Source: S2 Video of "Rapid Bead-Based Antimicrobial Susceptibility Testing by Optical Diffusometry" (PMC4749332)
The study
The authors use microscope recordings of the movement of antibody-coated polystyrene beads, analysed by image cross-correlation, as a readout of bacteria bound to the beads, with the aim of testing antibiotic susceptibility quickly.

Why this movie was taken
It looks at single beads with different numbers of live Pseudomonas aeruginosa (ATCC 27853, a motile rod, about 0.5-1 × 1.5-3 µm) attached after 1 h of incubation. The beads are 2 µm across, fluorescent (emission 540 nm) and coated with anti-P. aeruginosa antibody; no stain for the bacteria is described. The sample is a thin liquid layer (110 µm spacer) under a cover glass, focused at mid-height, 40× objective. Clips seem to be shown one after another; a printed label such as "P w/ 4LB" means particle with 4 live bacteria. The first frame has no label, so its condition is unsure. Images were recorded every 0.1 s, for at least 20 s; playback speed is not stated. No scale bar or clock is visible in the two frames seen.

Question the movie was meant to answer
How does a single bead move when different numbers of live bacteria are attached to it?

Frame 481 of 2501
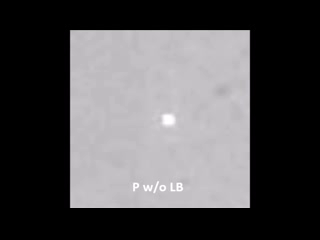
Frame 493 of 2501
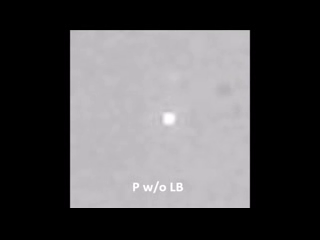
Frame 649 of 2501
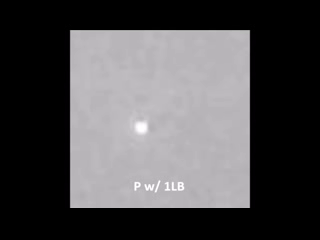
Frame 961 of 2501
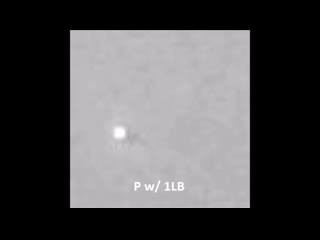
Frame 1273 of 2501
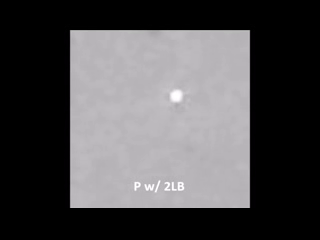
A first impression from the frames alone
The probable cell stands out from the bead and leads it, suggesting attachment by a pole and towing rather than pushing from behind. Seen: from frame 785 to 999 the smudge lies ahead of the bead and to the inner side of the loop, with its centre a little over one apparent bead diameter from the bead centre in most of these frames. Inference: a rod lying flat on the bead should sit closer, so the cell may be held at one pole and project outward. If its flagellum is at the free pole, the bead is being pulled by a leading flagellum; if at the bound pole, the filament must work in the narrow space beside the bead. Bead glare may hide the inner part of the cell and push its apparent centre outward. Which pole an antibody bead captures may decide whether a bound cell is an engine or only drag.

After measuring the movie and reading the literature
Bead's dark spot leads, trails, then leads again
In the one clip of a bead with a single live bacterium, a dark spot that is probably the bacterium leads the bead, then trails it for about five seconds while the bead backs along its own path, then leads again, so being in front does not show which end of the cell is attached.

A bead labelled as carrying one live Pseudomonas has a dark smudge beside it. The first reader saw the smudge ahead of the bead, on the inner side of a loop, about one apparent bead diameter out, and inferred a cell held by a pole that tows rather than pushes.

What cannot be tested comes first. No flagellum is visible, there is no depth tracking, and this is one bead. The other live one-cell bead, in S1 Video, did not move in relation to its cell.

The observation holds. From frame 701 to 1001 the smudge is ahead in 61 of 61 sampled frames, about 50 degrees to the inner side, and its centre is 12-14 pixels from a bead that looks 13 pixels wide. A dark lobe alone proves little, since control beads have lobes as strong; what separates this clip is that the lobe follows the direction of motion, though the four-cell clip shows some of this too.

The conclusion of towing rather than pushing does not hold for the whole clip. At 511-551 the smudge leads in 9 of 9 frames; at 566-676 it trails in 23 of 23; from 686 it leads again. At both reversals the sense of rotation flips as well, and the bead goes back within about 2-3 pixels of its path, with the smudge within about 20 degrees of its earlier bearing. A rigid body in water at this scale should do this when its motor reverses. P. aeruginosa's single polar flagellum pushes or pulls the cell according to its rotation, so motor switching is the simplest cause, inferred at about 70%. A turn in depth remains possible because the bead blurs at the second reversal.

Leading therefore does not identify the attached pole. The smudge lies farther out than a flat rod should, which favours a protruding cell, but the blob has no consistent axis and leans away from straight end-on. The resolved rod in S1 protrudes obliquely, about 56 degrees from the radius, as Fig 3A shows. Glare may exaggerate the distance.

The paper mentions circling, rolling, spiraling and attachment orientation, but not reversal or which end leads. The nearest known result is Caulobacter attached by a pole, which pushes and hauls a bead by turns; E. coli attached by a pole usually pulls. What is left as new is one instance in another species with antibody capture. That a direction-averaging readout may undercount a cell that backs over its track is speculation.

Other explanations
For the movement:
1. Turn in depth seen in projection: about 15%. For: defocus at 661-691, at the second reversal. Against: in-plane speed (3.2 against 3.0 px) and smudge distance (10.75 against 12 px) hardly change in the trailing phase, and path and bearing are nearly retraced. No depth measurement exists.
2. Fixed towing (first reader): about 5%. For: 61/61 and 9/9 frames ahead. Against: 23/23 behind in the same clip.
3. Diffraction lobe of a tilted or defocused bead: about 5%. For: lobes of equal or greater strength occur in control clips. Against: one-sided, seen in focus, locked to motion.
4. Compression or lag artefact: about 3%. For: block noise and dark halos around control beads. Against: the lobe is 40-50 deg off axis and switches from ahead to behind.
5. Free cell or second particle nearby: about 2%. Against: constant bearing through a full turn.
For attachment only:
6. Rod lying flat or strongly oblique, displaced outward by glare: about 40%. For: blob tilt 59 deg, S1 tilt 56 deg. Against: lobe centre 12-14 px and outer edge about 21 px.

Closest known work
NEAREST: PMC9568603 (opened): Caulobacter attached by one pole to a 1 um bead alternately pushes and hauls it, with reversals. Same behaviour; differs in species, holdfast rather than antibody, bead size, and a flagellar pole that is known.
PMC6023875 (opened): E. coli on 2.2 um beads, mostly polar attachment; single cells almost exclusively pull; elongated loaded cells pull or push and reverse by stopping and backing.
PMC4817248 (opened), PMC3909247 (opened): free P. aeruginosa, one polar flagellum that pushes or pulls, run-reverse swimming; no bead.
PMC7699397, PMC5389350 (opened, keyword passages only): later bead diffusometry papers; no reversal account found there.
PMC9849799 (opened): S. aureus hitchhiking on P. aeruginosa; no attachment geometry in passages seen.
LEFT AS NEW: only the instance, one P. aeruginosa bead captured by antibody, backing along its curved path.

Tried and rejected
Deciding flagellar pole from push/pull speed: 2.8, 3.2 and 3.0 px per step, no answer. Rod axis from the S2 blob: no consistent axis, and the median leans away from end-on. Circular-shift null within the loop: uninformative, 0.95 against 0.98. S1 as a repeat: failed; its rod segmentation also picked a wrong object near the bead in some frames, 2 of the 10 printed, so the medians are approximate. Dead-cell smudge in S3: none stands out from halos by eye, although lobe strength is equal or higher. Micrometre calibration: halves disagree. Phase limits were set after seeing the sign of velocity; all 6 excluded frames are reported. No null was run for the retracing of the path.

